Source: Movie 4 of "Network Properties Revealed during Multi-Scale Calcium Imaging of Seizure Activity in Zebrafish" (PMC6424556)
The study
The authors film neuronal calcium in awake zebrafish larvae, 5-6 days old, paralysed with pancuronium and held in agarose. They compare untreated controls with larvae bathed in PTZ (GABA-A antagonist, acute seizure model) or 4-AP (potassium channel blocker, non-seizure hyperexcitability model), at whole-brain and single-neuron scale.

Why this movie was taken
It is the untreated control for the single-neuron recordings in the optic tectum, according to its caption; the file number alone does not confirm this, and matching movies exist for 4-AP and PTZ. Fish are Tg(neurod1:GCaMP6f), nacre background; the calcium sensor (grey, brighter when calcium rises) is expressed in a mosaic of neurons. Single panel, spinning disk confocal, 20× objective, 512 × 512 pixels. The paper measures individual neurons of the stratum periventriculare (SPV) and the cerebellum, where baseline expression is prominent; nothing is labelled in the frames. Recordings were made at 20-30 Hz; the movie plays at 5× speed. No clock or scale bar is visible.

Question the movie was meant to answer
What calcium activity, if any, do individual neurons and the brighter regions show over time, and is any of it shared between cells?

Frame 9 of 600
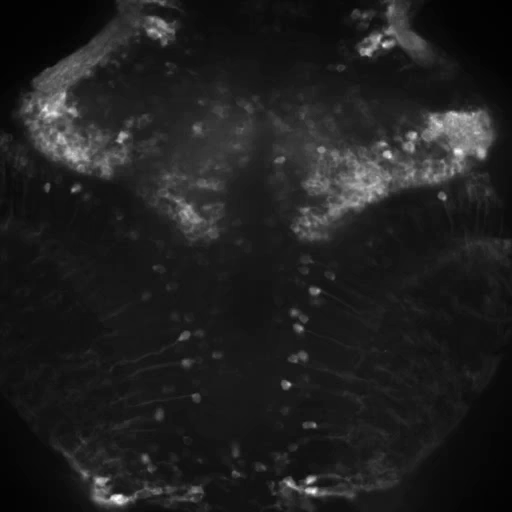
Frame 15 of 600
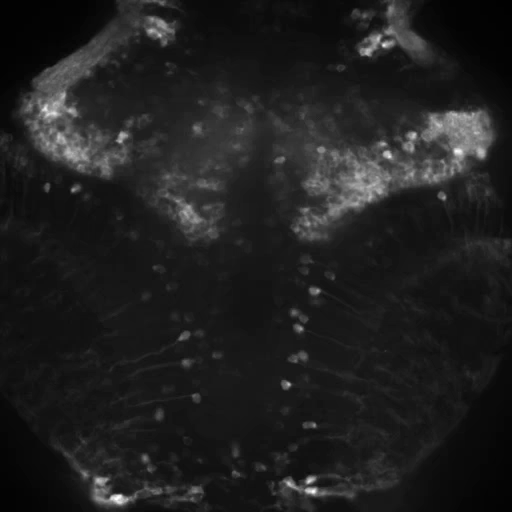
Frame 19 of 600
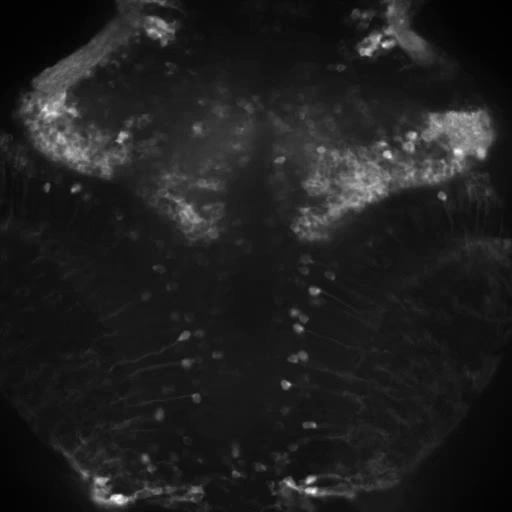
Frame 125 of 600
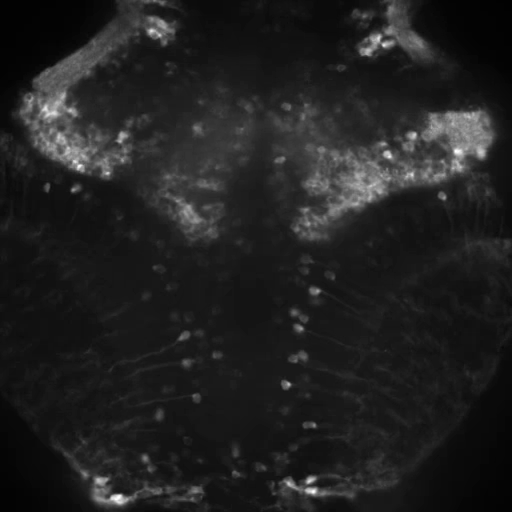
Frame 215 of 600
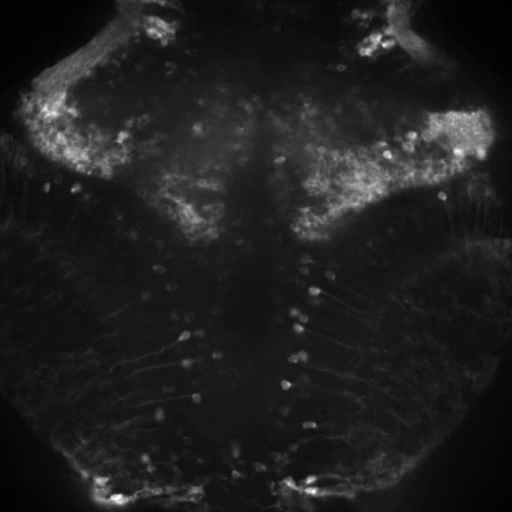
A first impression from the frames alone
One hindbrain cell turns a rhythmic episode into a seconds-long plateau. The cell is inconspicuous at frame 51 and bright by frame 68, when the strong cerebellar waves start. It stays bright through frame 125, then fades to near rest by frame 215. It does not follow the individual waves, and an adjacent patch also declines slowly. GCaMP6f alone would not normally hold a plateau this long after one burst, so sustained firing or prolonged calcium entry is probable. An integrator or state-encoding neuron is one guess; a slow modulatory neuron is another.

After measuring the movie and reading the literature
A small cell cluster smooths a rhythmic burst
In one untreated zebrafish larva, one small near-midline cell brightened once, smoothly, across a short run of rhythmic cerebellar pulses and then dimmed slowly, as did five faint spots beside it, while 39 of 48 other active spots in the cerebellar and hindbrain part of the field clearly dipped between pulses.

Three limits come first: this is one episode in one fish, nothing reports firing or cell type, and frames cannot be securely converted to seconds.

The event itself is real. A compact spot at x=289, y=107, right of the midline and between the cerebellar wings, rises from 41-45 to 87 grey levels and returns to 43-44 by about frame 206. Drift, saturation and overall brightness do not explain it, and the surrounding ring gains only 8 counts. Caudal cerebellum and dorsal hindbrain cannot be told apart here.

The timing differs from the first reading. The rise begins at frames 46-48 with the first moderate cerebellar wave, and the signal is a rounded hump peaking at frame 96.

The distinctive feature is missing troughs. Among 56 spots active in the episode, the cell loses 4% of its rise between two strong waves and all six spots of its local cluster lose 0-11%. Of 50 others, 41 lose at least 30%, while three distant spots also lose 10% or less, so the behaviour is locally concentrated but not unique. Video compression was a concern; re-encoding a synthetic wave-following cell preserved 18-20 of 21 counts of trough at settings bracketing this file, though a harsher setting did not.

Does this show sustained drive? For the cell, moderately. A constant drive fits with R2 0.987. Filtering wave-locked input from five cerebellar sources gives 0.87-0.97, so overall fit is not decisive, but all 15 variants predict troughs of 11-22 counts against 2.3 observed. For the patch, the case is weak: constant drive wins in only 2 of 6 cluster spots. Slow clearance or nuclear indicator remains a serious rival.

The long tail is not special evidence. Tails of 43 and 142 frames follow fairly abrupt onsets in 4-AP cells, and nothing requires firing after the waves end. 'Integrator' or 'state-encoding' is therefore untested, not supported. The staggered peaks in the patch, from about frame 88 to 186, are a lead, but overlapping out-of-focus processes could produce them.

Movies 5 and 6 offer no identifiable counterpart. None of the paper's five figures, nor the text searched, reports the event. Sustained and ramping granule-cell calcium is already published in larval zebrafish for light stimuli (PMC11255392). What remains is one spontaneous example near a rhythmic episode: a modest new case of a known kind. Repeated episodes in new fish, with fictive motor recording and an indicator excluded from the nucleus, would decide between sustained drive and slow clearance.

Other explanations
1. Slow calcium/indicator clearance or nuclear indicator, with ordinary wave-locked firing: about 25%. For: best wave input fits R2 0.970; 4 of 6 cluster spots fit a filtered wave input better than sustained drive; tails of 43 and 142 frames follow fairly abrupt onsets in Movie 5 cells 404,169 and 335,225. Against: all 15 such models leave troughs of 11-22 counts, observed 2.3; a two-stage filter of the left-average input also failed (R2 at most 0.90), but was not run on single-cell inputs.
2. Blurred sum of several out-of-focus cells or processes with staggered timing: about 15%. For: diffuse patch, staggered peaks. Against, for the cell only: compact 46-px spot, small ring signal.
3. Compression smoothing: about 6%. Against: re-encoding test and 41 of 50 other spots with preserved dips. For: crf 33 removes most of a trough, and the original encoder is unknown.
4. Local focus shift or damage: about 4%. Against: drift at most 0.15 px, stable neighbour at 279,158, return to baseline.
5. Persistent-state/integrator or modulatory neuron: a subset of the main reading, under 10%. No persistence after the waves is needed, as the signal falls once they end; untested against eye or motor state.

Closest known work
Nearest: PMC11255392 (opened, passages): larval zebrafish granule cells show sustained and slowly ramping 'integrator-like' calcium responses to light over seconds. Same: species, smooth slow cerebellar calcium. Differs: evoked and repeated; here spontaneous, one episode, region and cell type unknown. What is left as new: only a spontaneous example beside a rhythmic episode.
PMC5608914 (opened, passages): self-oscillating hindbrain population, period near 20 s, and gaze-position-tuned neurons. Same: slow hindbrain activity. Differs: left-right alternation, no hump spanning faster cerebellar waves.
PMC6936144 (opened, passages): oculomotor integrator neurons with nuclear GCaMP6f. Same: persistent hindbrain activity. Differs: tied to eye movement, rhombomeres 5-8.
PMC11741519 (opened, passages): mouse unipolar brush cells low-pass filter input; 9 of 27 took over 1 s to halve. Same: computation. Differs: slices, mammal.
PMC10166860 (not opened; abstract opening in search): anterior hindbrain heading network stable over seconds; only a lead.

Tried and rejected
Drift, saturation and global brightness; compression, by re-encoding a synthetic cell. Rejected: the claim that a long decay alone requires prolonged firing (long tails after fairly abrupt onsets, Movie 5). Withdrawn: my use of the left-average wave input as decisive against filtering (R2 0.89); single-cell inputs reach 0.970. Corrected: seven, not eight, followers in the dim subset, three of them tectal; replaced by the 56-spot count. Frame-rate calibration from PTZ events and SPV event rates was inconclusive. Centroid tracking of the cell was contaminated by its neighbours. One search for zebrafish unipolar brush cells returned no zebrafish recording.

